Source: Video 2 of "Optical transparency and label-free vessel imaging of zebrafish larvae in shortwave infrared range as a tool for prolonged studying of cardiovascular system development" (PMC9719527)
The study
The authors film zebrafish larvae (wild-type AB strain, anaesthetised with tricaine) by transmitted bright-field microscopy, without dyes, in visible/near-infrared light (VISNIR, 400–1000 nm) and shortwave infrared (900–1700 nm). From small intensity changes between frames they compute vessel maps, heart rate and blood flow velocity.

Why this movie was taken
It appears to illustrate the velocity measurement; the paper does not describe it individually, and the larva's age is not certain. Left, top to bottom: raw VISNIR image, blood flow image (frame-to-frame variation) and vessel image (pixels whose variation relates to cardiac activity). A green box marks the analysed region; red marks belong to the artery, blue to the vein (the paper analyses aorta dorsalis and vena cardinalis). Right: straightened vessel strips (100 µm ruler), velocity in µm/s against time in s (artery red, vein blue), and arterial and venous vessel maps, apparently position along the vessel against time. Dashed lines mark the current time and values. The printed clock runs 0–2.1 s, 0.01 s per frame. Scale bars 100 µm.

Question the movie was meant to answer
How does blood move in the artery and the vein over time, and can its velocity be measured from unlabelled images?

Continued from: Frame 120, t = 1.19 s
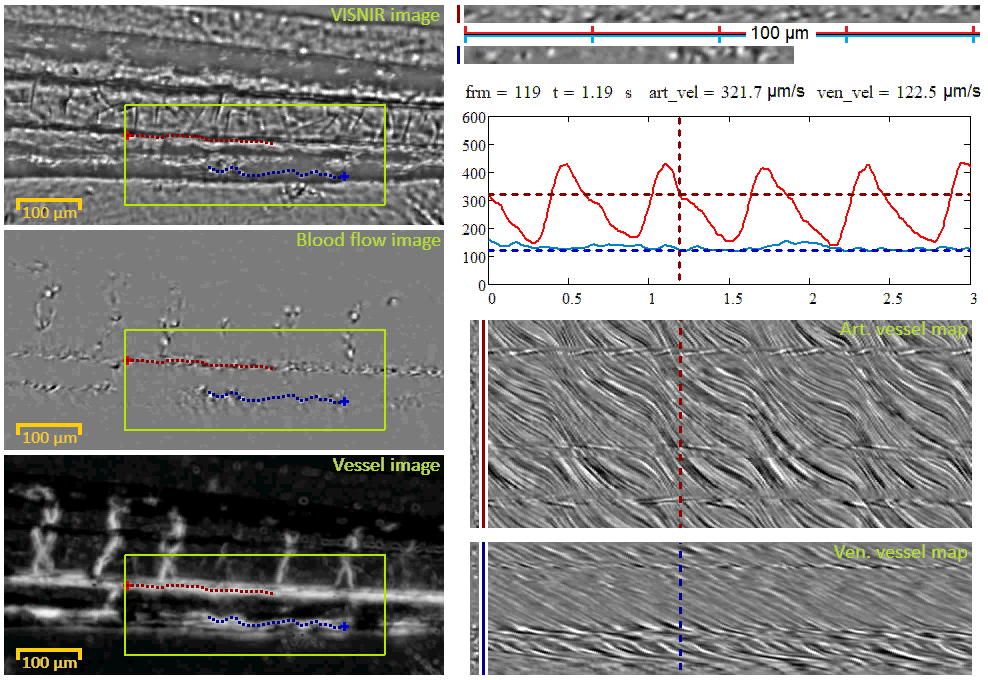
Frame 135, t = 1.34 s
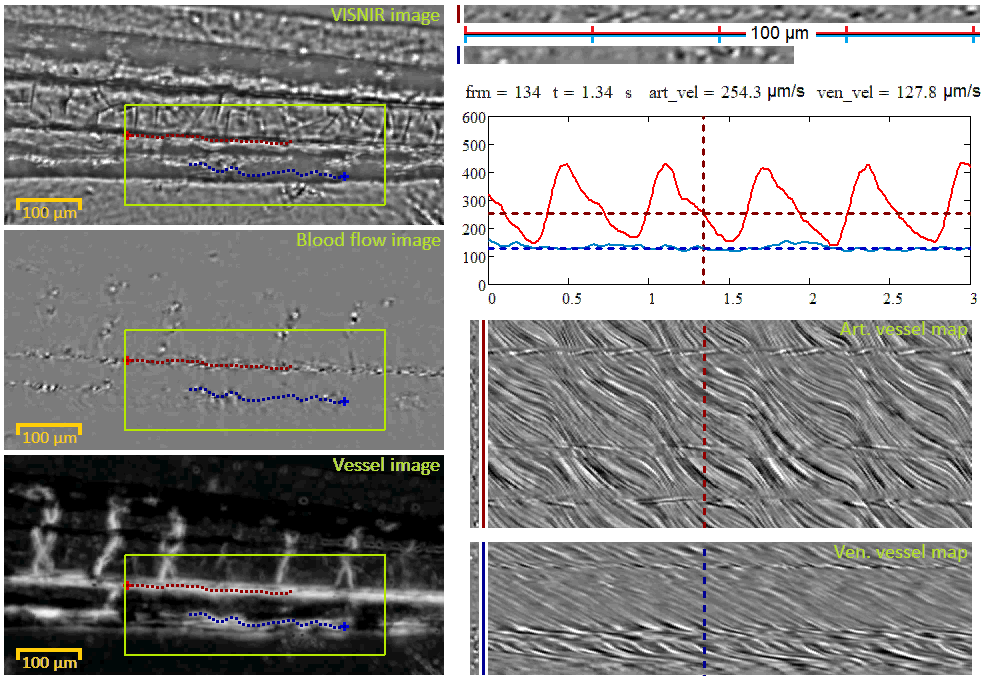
The aortic blood stops its abrupt post-ejection fall and settles onto the shoulder, so something is again holding up the driving pressure. Arterial cells slow from 322 to 302 µm/s by 1.22 s, barely change to 1.24 s, then lose about 4–6 µm/s per 0.01 s to reach 254, their tracks flattening in the arterial map. Although the initial fall was steeper this time, the shoulder begins near the same speed and phase as in the last beat (305 µm/s at 0.62 s). Pressure stored in the elastic outflow tract and arteries may therefore set this level, largely independent of how abruptly ejection ended. The hold is brief and gives way to a steady decline, so its duration varies.

Venous cells dip to 119 µm/s, rise to 134 by 1.29 s, then ease to 128. This rise follows the arterial peak by about 0.19 s, against 0.17 s last beat, so I discounted a delayed pulse too readily. Yet it is no larger than other venous fluctuations, so velocity error remains possible.

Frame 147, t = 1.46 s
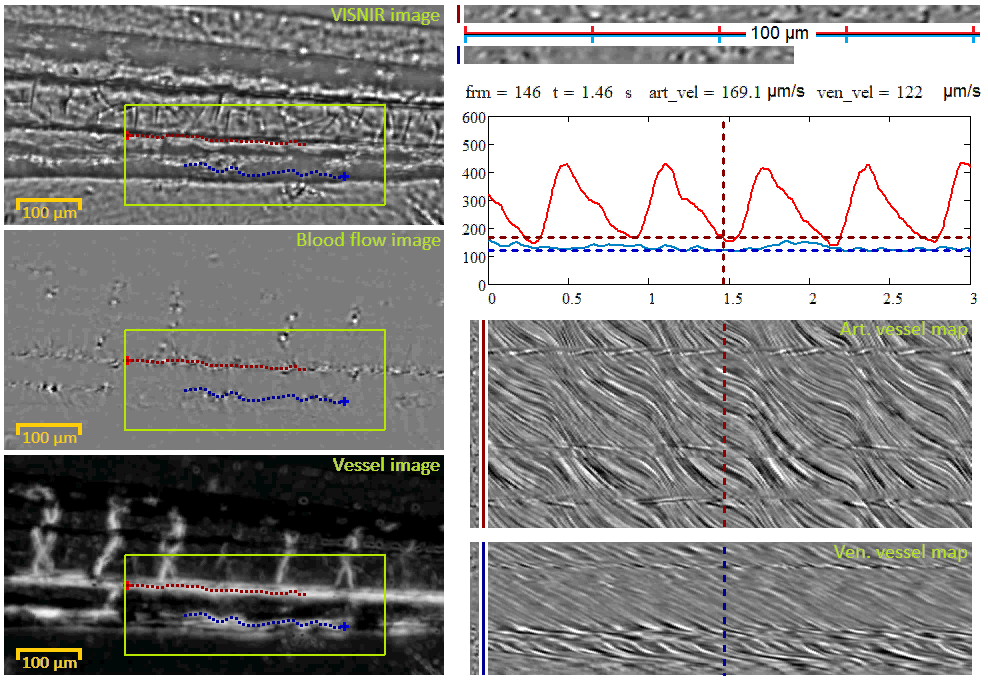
The heart is between ejections, and the pressure stored on the arterial side is running low. Aortic cells slow from 254 to 183 µm/s by 1.42 s at a nearly constant 7–10 µm/s per 0.01 s, then lose only about 3 per 0.01 s to reach 169, and their tracks flatten in the arterial map. The late easing recurs in each beat, probably because arterial walls near the end of their recoil still push slowly against small-vessel resistance. Cells still change position in the intersegmental vessels, so these branches remain perfused.

At matching phases of the last beat, aortic cells moved at 213 and 196 µm/s, against 218 and 183 now. The plotted trough ahead, near 155 µm/s, is also lower than the last one at 167, so run-off again varies more than rhythm.

Venous cells ease from 128 to about 121 µm/s and stay there. Their recent rise was therefore brief, whereas the previous one lasted about 0.3 s, which weakens the case for a repeatable delayed pulse.

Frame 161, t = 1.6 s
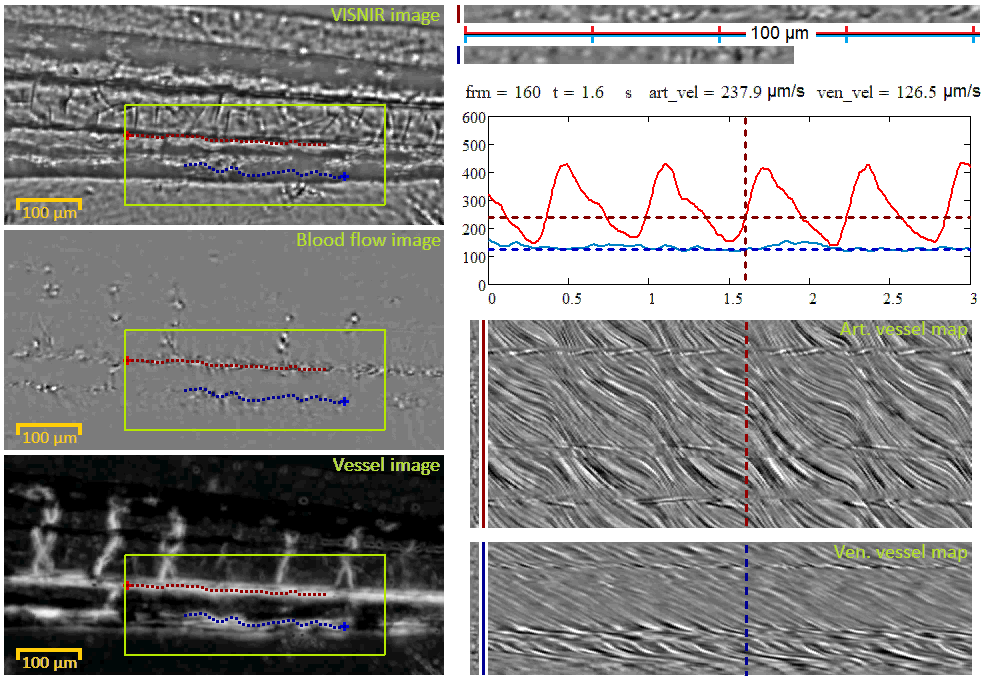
The next heartbeat reaches the aorta and again turns its blood from run-down to surge. Arterial cells slow from 169 to 154 µm/s by 1.48 s, stay there to 1.51 s, then speed up gently to 170 by 1.55 s and more sharply to 238 by 1.60 s, their tracks starting to steepen in the arterial map. The ventricle, out of view, is probably raising outflow pressure slowly at first and then ejecting briskly, although averaging in the velocity estimate could also round this onset. Speed one 0.62 s cycle after the 0.99 s point is on course for about 260 µm/s, so pacing remains regular while the troughs vary: 147, 167 and now 154.

Venous cells slow from 122 to 117 µm/s by 1.53 s, then recover to 127 as the aorta accelerates. This minimum comes earlier in the cycle than the one at 1.03 s during the last surge, so it is not locked to the heartbeat, which further weakens atrial contraction as its cause.

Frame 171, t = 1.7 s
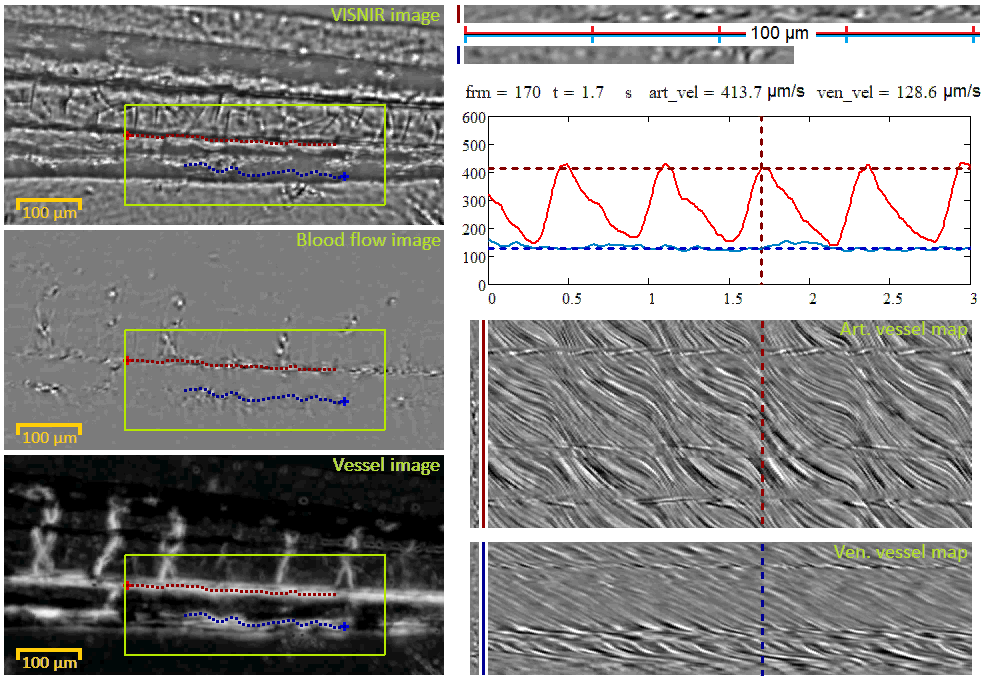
The heart's ejection drives the aortic blood almost to the third peak of the movie. Arterial cells speed up from 238 to 414 µm/s, gaining about 24 µm/s per 0.01 s at first but only 7 at the end, so the driving pressure gradient is probably levelling off as ejection nears its strongest point. Their tracks steepen in the arterial map. A cell at these speeds would advance about 34 µm in 0.1 s, against about 13 µm for one in the vein.

The speed passes about 262 µm/s near 1.61 s, as expected one cycle after the 0.99 s point, so pacing stays regular. The plotted peak, near 415 µm/s, is only slightly below the earlier 428 and 430, whereas troughs have ranged from 147 to 167. Ventricular output may therefore repeat more closely than the run-off between beats, though velocity cannot give stroke volume.

Venous cells stay within 125–129 µm/s, so this surge, like the earlier ones, sends no prompt pulse into the vein.

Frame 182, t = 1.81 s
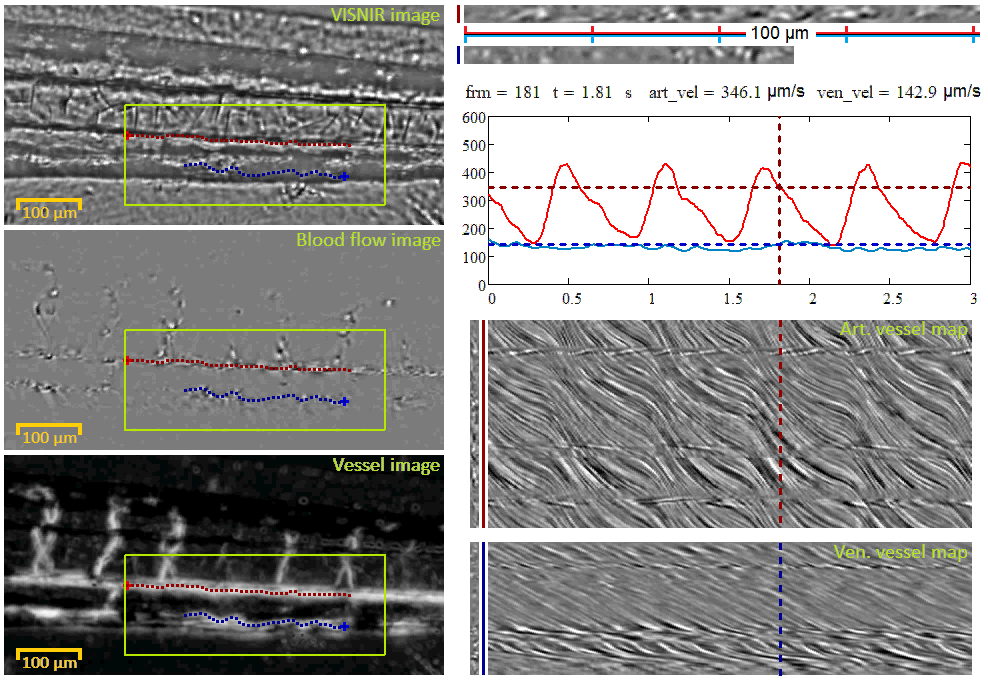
The heart's push on the aortic blood passes its third visible maximum and begins to fade. Arterial cells hold at 410–414 µm/s from 1.70 to 1.74 s, then slow to 346 by 1.81 s, fastest at about 13–15 µm/s per 0.01 s before easing to about 5, and their tracks begin to flatten in the arterial map. Ventricular ejection is probably nearly balanced by run-off during the plateau, then wanes. The peak comes one 0.62 s cycle after the last, but the fall resembles the one after the first peak (344 at this phase) rather than the abrupt one after the second (322), so the early fall varies while pacing holds.

Venous cells speed up from 129 to 143 µm/s, beginning at the arterial plateau. The plotted rise tops out near 1.85 s, about 0.14 s after the arterial peak, against 0.17 and 0.19 s before, which revives a delayed, damped pulse. The next plotted beat shows no comparable rise, so local fluctuation still competes.

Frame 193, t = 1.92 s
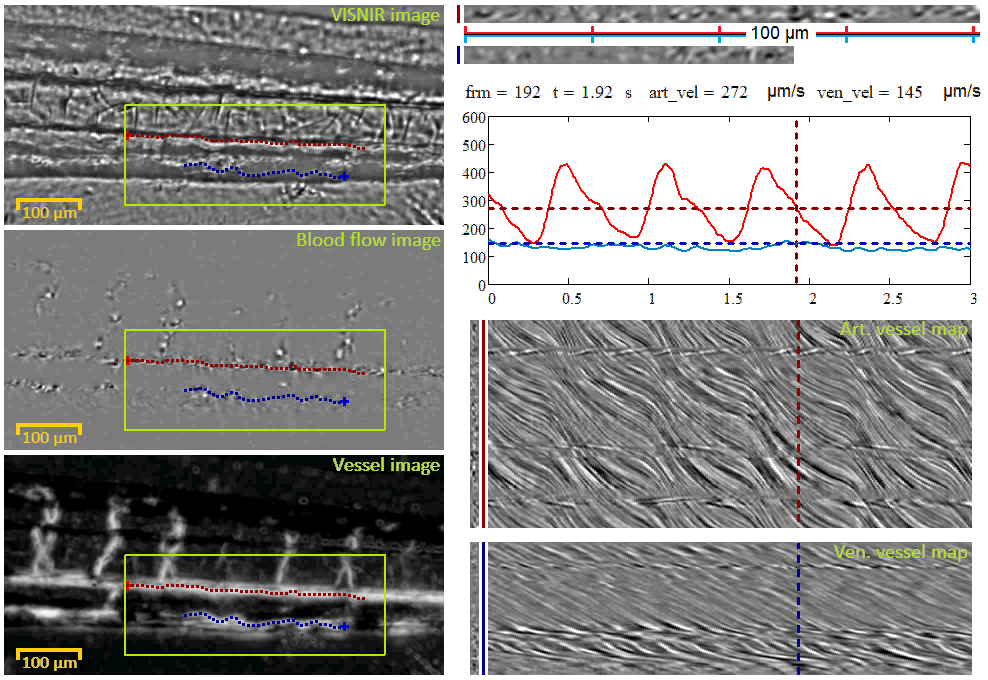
The aortic blood passes through this beat's post-ejection shoulder, but here the shoulder is only a slower stretch of decline. Arterial cells slow from 346 to 294 µm/s by 1.90 s, mostly at 4–8 µm/s per 0.01 s, then to 272 by 1.92 s at about 11. The previous beat fell abruptly and then nearly paused at 302; this one crosses that level without stopping, yet reaches nearly the same speed at this phase. Ejection probably fades more gradually here, so the recoil of the elastic outflow tract blends into its end instead of showing separately. That weakens my idea that stored pressure sets a fixed holding level near 300.

Venous cells peak at 156 µm/s at 1.85 s, then ease to 145, still above the 125–129 before the rise. This is the largest venous rise so far, although the arterial peak was slightly lower than usual. A damped pulse alone explains that poorly; a local change in venous inflow or velocity error could contribute.

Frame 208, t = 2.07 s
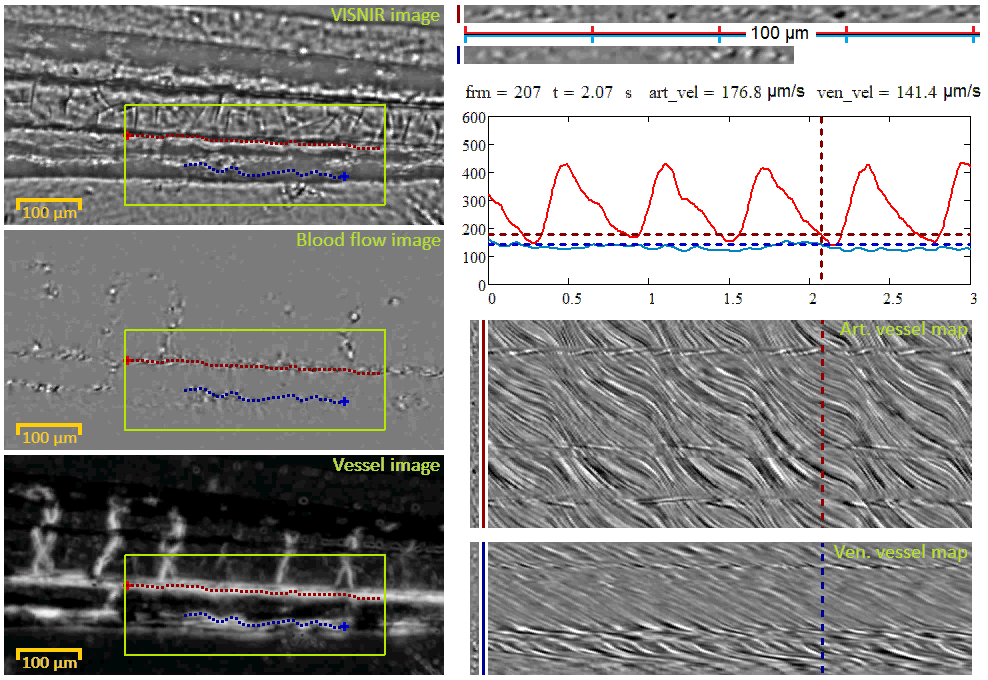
The heart is between beats and the aortic blood keeps running down, its cells slowing from 272 to 177 µm/s while still moving tailward. The slowing eases overall, from about 11 to 3–7 µm/s per 0.01 s, as expected if recoil of the arterial walls is nearly spent against small-vessel resistance. It is uneven, with a near-pause around 1.97 s that may be velocity error or a last trace of stored outflow pressure. At 2.04 s the cells move at 193 µm/s, against 196 and 183 at this phase of the two beats before, so different early falls again converge on a similar late run-down.

Venous cells rise again to 151 µm/s near 1.97 s, then ease to 141. This two-humped elevation, lasting nearly 0.3 s, fits slow inflow variation or velocity error better than one delayed pulse. By 2.07 s the artery runs only a quarter faster than the vein.

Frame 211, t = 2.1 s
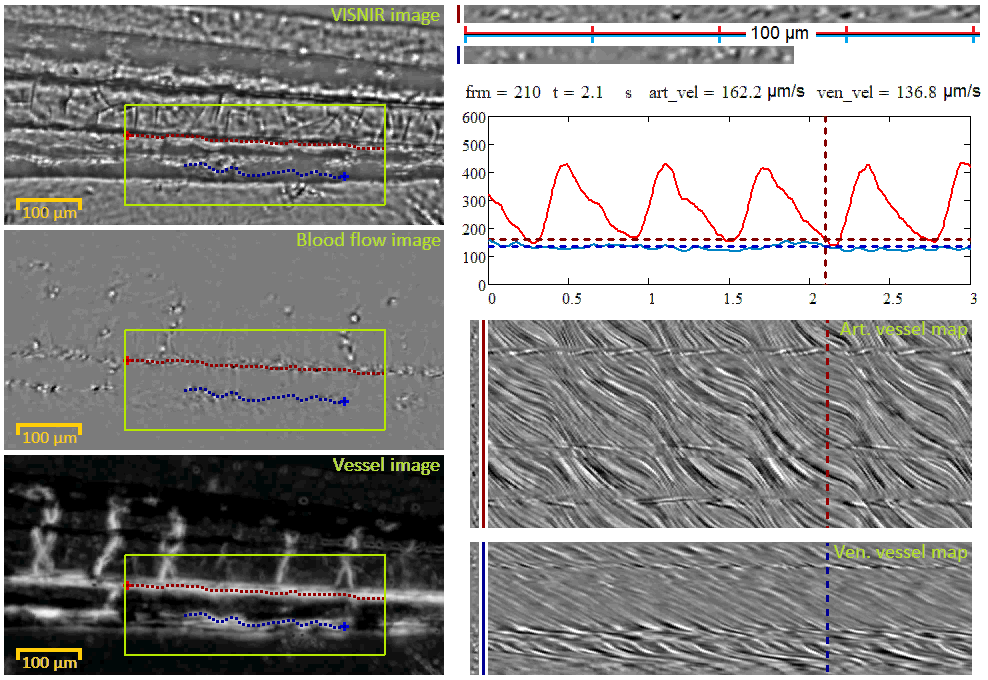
The heart has still not ejected again, so the aortic blood coasts on weakening stored pressure. Arterial cells slow from 177 to 162 µm/s, losing about 7, 5 and then 3 µm/s per 0.01 s, and their tracks lie nearly at their flattest in the arterial map. They match the last beat closely at 2.08 s (170 against 169 µm/s one cycle earlier), and by 2.10 s are slightly faster than the 154 µm/s at which that beat bottomed out. The late run-down therefore repeats to within about 10 µm/s although the two falls began very differently. That fits a discharge governed mainly by arterial recoil and small-vessel resistance rather than by how ejection ended, but pressure is not measured.

Venous cells slow from 141 to 137 µm/s, within earlier fluctuations. Over the movie, unlabelled blood cells reveal a nearly threefold arterial swing, from 147 to 430 µm/s, against 117–157 in the vein, where no consistent heartbeat emerges.

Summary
The larva's heart, out of view, drives blood tailward through the dorsal aorta, and the cardinal vein returns it. The moving blood cells themselves provide the contrast. At 0 s aortic cells are slowing after a beat, reaching a trough near 147 µm/s at 0.28 s. Three surges follow, peaking near 428 µm/s at 0.48 s, 430 at 1.10 s and 414 at 1.70–1.74 s, a 0.62 s cycle of about 97 beats per minute. Each rise is fast, probably ventricular ejection, and each fall is slow. Later troughs are about 167 µm/s (0.90 s) and 154 (1.5 s), and at 2.10 s cells are still slowing, at 162. Aortic flow never stops, probably because the elastic outflow tract and arteries recoil between beats. Venous cells stay within 117–157 µm/s, with no consistent heartbeat, as expected if small-vessel resistance and compliance damp the pulse. Cells climb from the aorta in some intersegmental vessels and descend in others; one descending vessel passes the aorta and empties into the vein, so both feeding and draining branches are in view.

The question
Partly answered. The movie shows clearly that aortic flow is pulsatile and forward throughout while venous flow is slower, opposite and nearly steady. Compare the near-peak at 1.07 s (406 against 132 µm/s) with the run-down at 2.1 s (162 against 137); arterial tracks bend with each surge. The opposite directions can be followed in the cells of the flow image itself. The marker trails lengthen at one steady rate, about 190 µm/s in both vessels, so they trace the vessel path and do not follow cells. The velocities are measurable without dye: slopes of the clearest arterial tracks give the same period and a similar mean and swing. No independent method checks their accuracy, however, and small venous changes may be error.

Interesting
First, aortic troughs vary (147, 167, 154 µm/s) more than peaks (414–430), while upstrokes stay 0.62–0.63 s apart. Run-off or filling may vary more than ejection or pacing. I am moderately sure of the pattern, but three beats are few. Filming heart and aorta together for many beats, including vessel diameter, would test it.

Second, a shoulder interrupts the arterial fall near 0.62–0.70 and 1.22 s but is only a slower decline by 1.9 s. Outflow-tract recoil, valve closure or a reflected wave could cause it. The shoulder is fairly clear and its cause is a guess. Imaging the bulbus and valve at the same time, or recording velocity at two aortic sites to detect a travelling wave, would separate these.

Third, a damped, delayed venous pulse may exist. Over the plotted 3 s the venous velocity varies by about ±4 µm/s at the heart period, 0.18 s behind the artery, which is not separable here from its slower fluctuations. In the companion recording, Supplementary Video 1, the same component is about ±7 µm/s with a 0.19 s lag and recurs in four of five beats. I have low to moderate confidence; many beats averaged on the arterial upstroke would decide.

Fourth, venous tracks bend near the headward end of the segment, always at the same positions and with no stronger heart-period change than elsewhere. The traced path probably crosses several strands, or cells differ in speed there, so one velocity hides local differences. Labelled vessels with position-resolved velocity would show which.

